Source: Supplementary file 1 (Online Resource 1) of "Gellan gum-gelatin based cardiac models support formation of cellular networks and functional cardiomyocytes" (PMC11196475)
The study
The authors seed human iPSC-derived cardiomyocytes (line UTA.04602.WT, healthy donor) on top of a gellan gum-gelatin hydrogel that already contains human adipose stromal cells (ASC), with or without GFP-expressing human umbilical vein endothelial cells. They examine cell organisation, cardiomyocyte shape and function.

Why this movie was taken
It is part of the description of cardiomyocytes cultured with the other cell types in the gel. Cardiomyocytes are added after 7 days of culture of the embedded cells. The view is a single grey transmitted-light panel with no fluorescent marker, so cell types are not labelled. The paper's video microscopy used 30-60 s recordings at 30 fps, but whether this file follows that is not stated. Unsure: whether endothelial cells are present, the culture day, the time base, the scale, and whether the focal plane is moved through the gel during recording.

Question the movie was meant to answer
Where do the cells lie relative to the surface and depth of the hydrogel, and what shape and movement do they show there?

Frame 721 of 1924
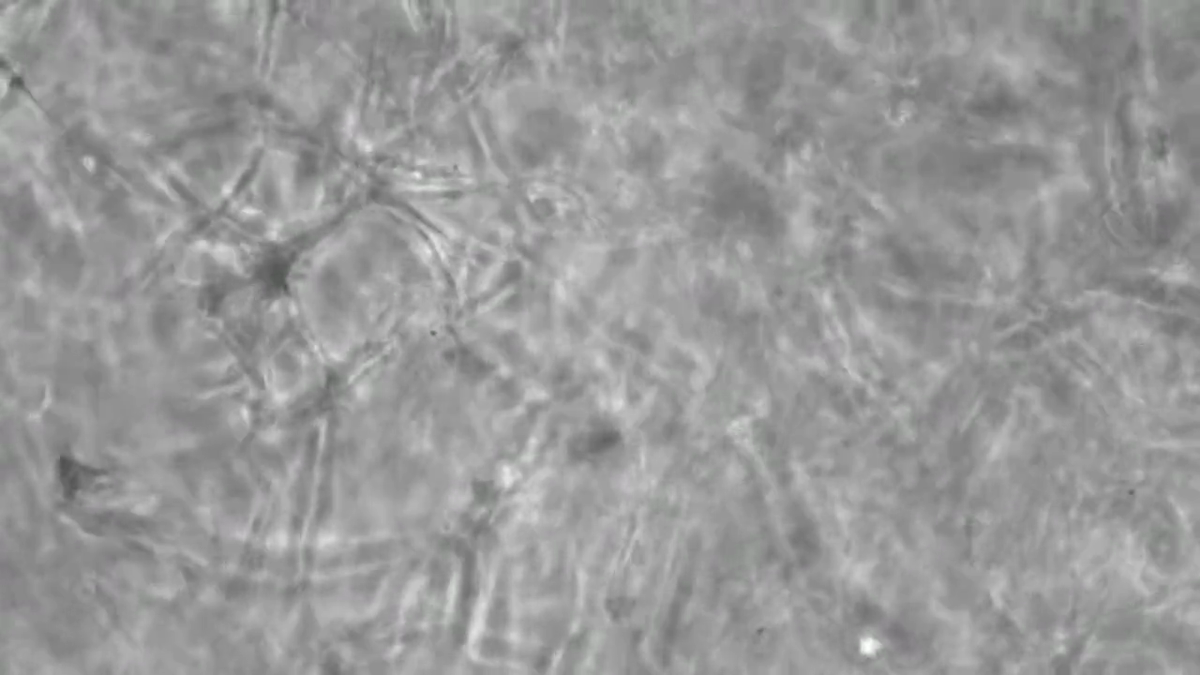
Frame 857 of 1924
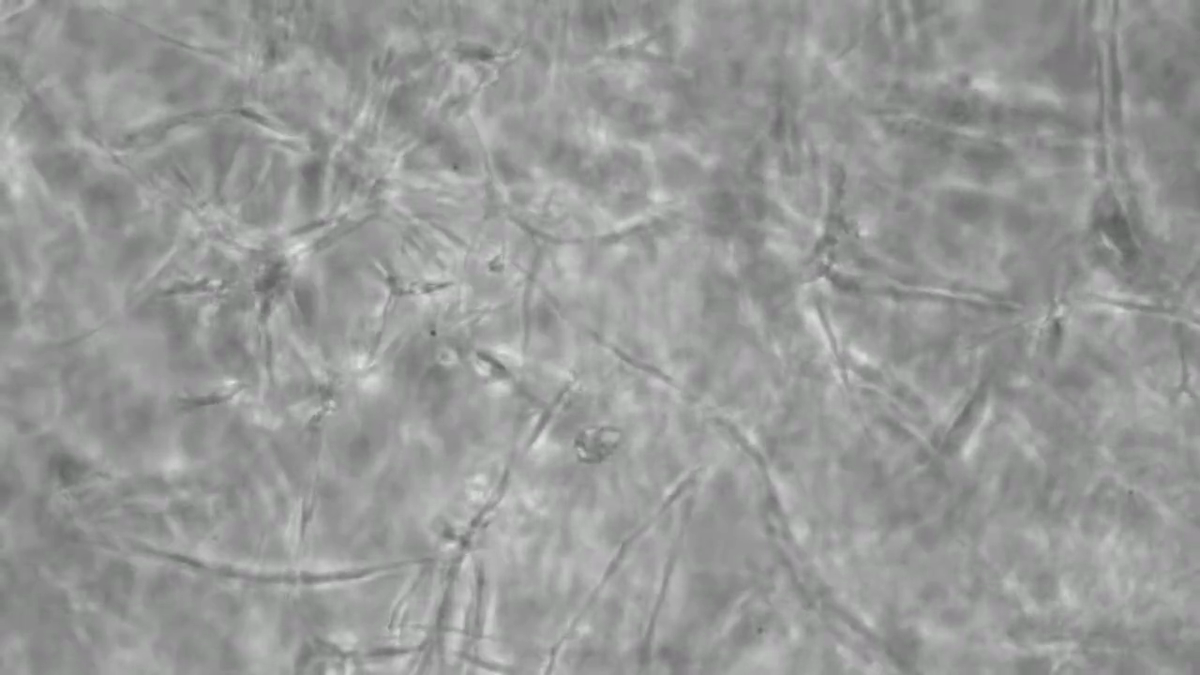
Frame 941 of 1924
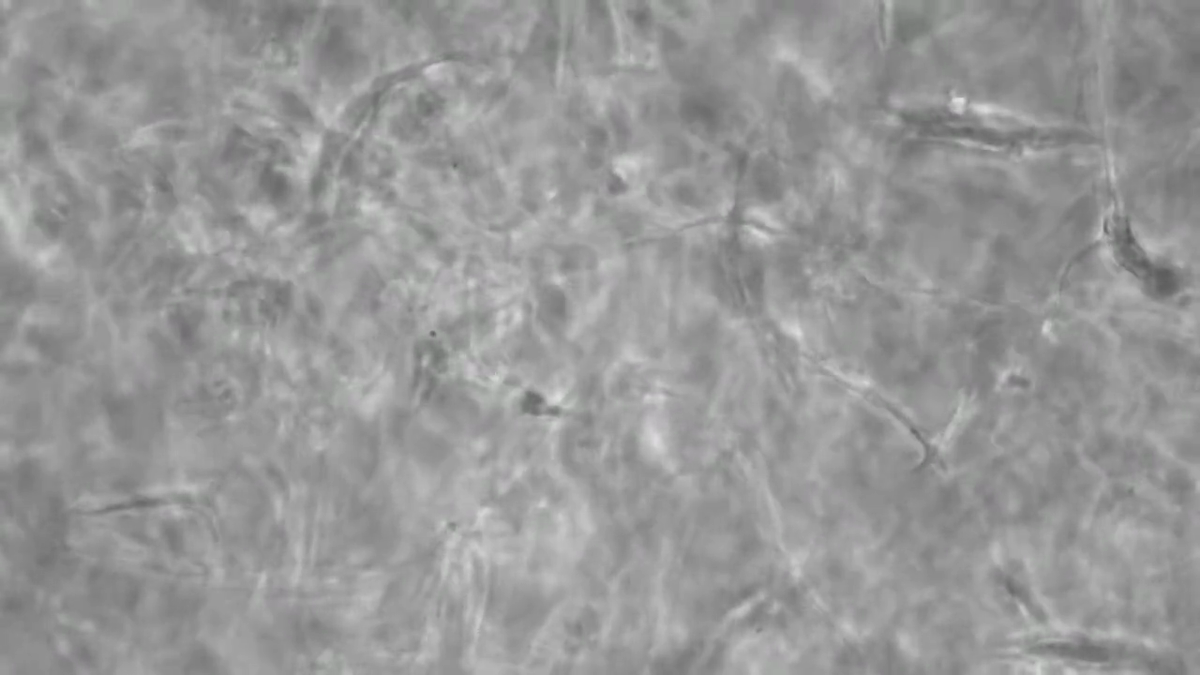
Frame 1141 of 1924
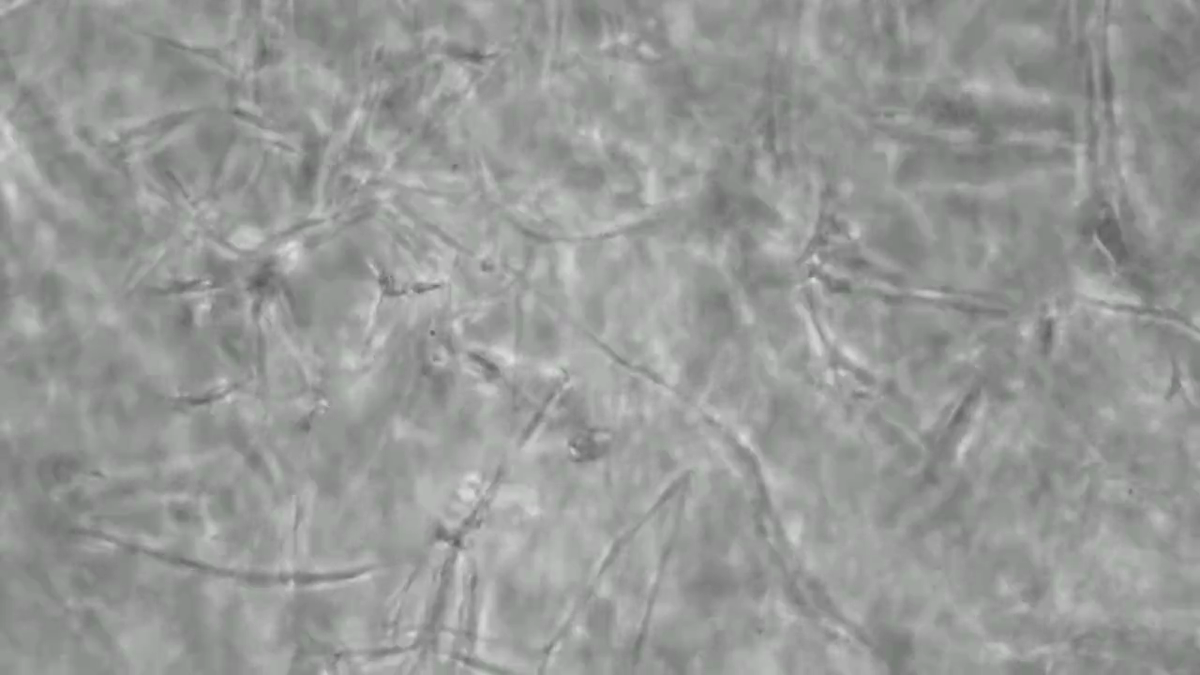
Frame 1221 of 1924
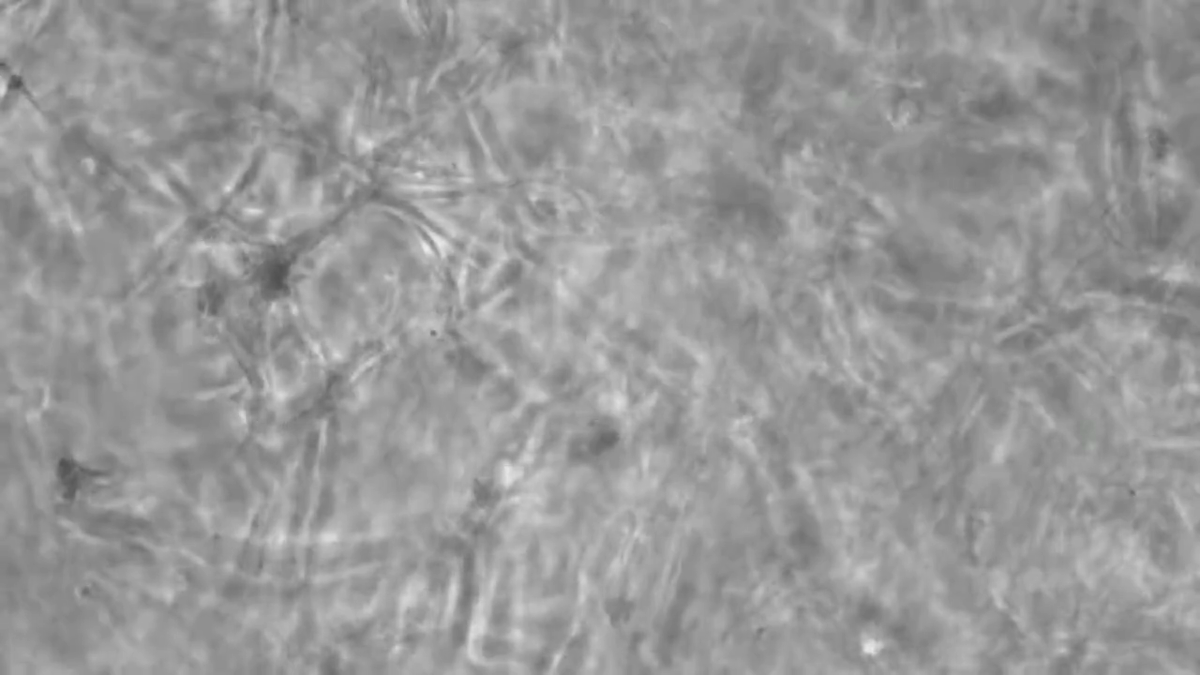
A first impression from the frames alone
The pull of each beat changes direction with depth as well as weakening. The notes measured movement falling from about 1.3% of the field width in the outermost crowded layer to about 0.5% in the sparse layer, and a different direction near frames 869 to 917 from that in the crowded sheet. Weakening alone would suit a passive gel that is fixed somewhere below. A turn in direction suggests more: loads routed along obliquely running cells, several contracting groups with different weight at different depths, or rotation of the tissue about an anchor. Which applies is inference.

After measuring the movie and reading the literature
Heartbeat pull turns sideways deeper in a gel
In one beating heart-cell gel, the outer layer is tugged mostly "up" the picture and a deeper layer mostly "left", probably because two differently directed and differently timed pulls add together, although their sources were not identified.

When this gel beats, the direction of the pull depends on depth. The movie is a focus sweep from a crowded layer of cells through struts and star-shaped cells to sparse round cells, then back. In the 15 of 42 beats with focus held still, the pull turns from 63-69 degrees (mostly up) at the topmost level to about 53 in the starting layer, 38 among the struts and 12 (almost purely left) among the star cells, while shrinking from 13 to 7 pixels. The two deeper values are one beat each, supported by neighbouring moving-focus beats. At the same image positions 67 of 71 patches turn the same way between starting and star-cell layers; repeated beats at one depth differ by 0.1 degree. The turn undoes itself on the return sweep, though not as an exact mirror: near the star-cell depth it reads 22 rather than 12 degrees. The observation stands for this one specimen; the cited frames 869-917 have moving focus.

Could it be optics? Refocusing shifts the image, so vertical motion might pose as sideways motion. At the star-cell layer this looks too small: neighbouring rest depths that match the contracted image differ by 0.6 px, where about 6 are required. In the upper layers the test is weak, so optics is unlikely but not excluded.

What does the turn mean? No test here locates the contracting cells. Passive gel under uneven surface pulling can also turn with depth, so the first reader's inference from turn to deeper mechanism does not hold as stated. More telling is that at fixed focus the path of a beat is bent: over 9 beats the upward part reaches 52% when the leftward part is at 11%, and persists longer in relaxation. One pull passed on in proportion would give a straight path. The leftward motion among the star cells lasts about as long as the surface leftward part (one beat, coarse sampling). I infer at least two groups, differing in direction, timing and depth reach. That the leftward pull grows towards the struts (4.8 to 9.0 px) would suggest a source inside the gel, but it rests on one held beat and the return sweep shows no clear peak. A consistent spin is not seen; routing along sloping cells is untested.

The paper uses this movie for migration and reports rate and timing only. Depth-dependent contraction of cardiomyocyte clusters is published (PMC10643565), as is twisting from designed layers (PMC11653608). What is left as new is a spontaneous turn of direction with depth, in one gel; no other movie could test it.

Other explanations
1. Passive gel pulled unevenly at the surface (about 0.45 as the reason for the different depth reach; it overlaps with the main explanation). By established elasticity, deeper layers feel a wider average of the surface pull, so direction may turn without any deep contraction, rotation or struts. For: directions are more uniform deeper (circular SD 32, 29, 27, 13 deg). It still needs two surface groups with different timing to bend the path. The first reader's contrast (passive gel weakens, a turn means more) is therefore too strong.

2. Vertical motion seen through tilted light, or focus drift (about 0.15). Refocusing does shift this image by tens of px over the sweep. Against: held beats reverse within about 1 px; at the star-cell layer the contracted image matches rest depths 781 and 813 almost equally (0.68, 0.67), which differ by about 0.6 px sideways, where a pull of constant direction would need about 6 px (my vector arithmetic). The fine, in-focus band shows a slightly larger turn than the coarse band. Not excluded: contracted images match rest images poorly (about 0.42 at the starting layer, about 0.5 at topmost and strut), so the vertical test says little there.

3. Rotation about an anchor (about 0.1). Fitted curl changes sign with depth (12, 4, -7, -2 px per 1000 px; not small at the top, but noisy). A consistent in-plane spin is not seen.

4. Loads routed along sloping cells (about 0.15 as main cause). Not tested; processes run in many directions.

5. Different places sampled at different depths: unlikely, because the turn is there at the same image positions (67 of 71), though features shift sideways between depths.

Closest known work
Nearest: PMC10643565 (opened), human iPSC-cardiomyocyte clusters in hydrogel recorded in 21 focal planes. SAME: contraction magnitude and duration differ with focal depth, shorter distally. DIFFERS: isolated clusters; the passages I read give magnitude and timing, not in-plane direction.
What is left as new: a spontaneous turn of in-plane direction with depth, with a bent path at fixed focus, in one cardiomyocyte-stromal gel.
PMC11653608 (opened): two layers built at 90 deg give twisting contraction. SAME principle; DIFFERS: designed layers.
PMC3984432 (opened): the source paper's video method; notes that single iPSC-cardiomyocytes lack one main axis of motion; no depth.
PMC5874032, PMC7511828, PMC6895104: openings seen in searches only; cardiac traction or motion vectors.

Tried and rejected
- Treating all 42 beats equally: focus drift adds up to 39 px mismatch in moving-focus beats.
- Fine-band angles of 102-105 deg at the topmost level, against 59-69 in the standard band: probably another correlation peak or layer. They disagree in size, not in sense, and were not used.
- First motion run failed on a library argument, replaced in a check.
- Strain maps: shrinkage at all depths (divergence -5 to -13 px per 1000 px, errors 1 to 7), too noisy to locate a contracting layer.
- Vertical displacement in µm: impossible, sweep uncalibrated.
- Folding on a fixed period jittered; onset alignment used instead.

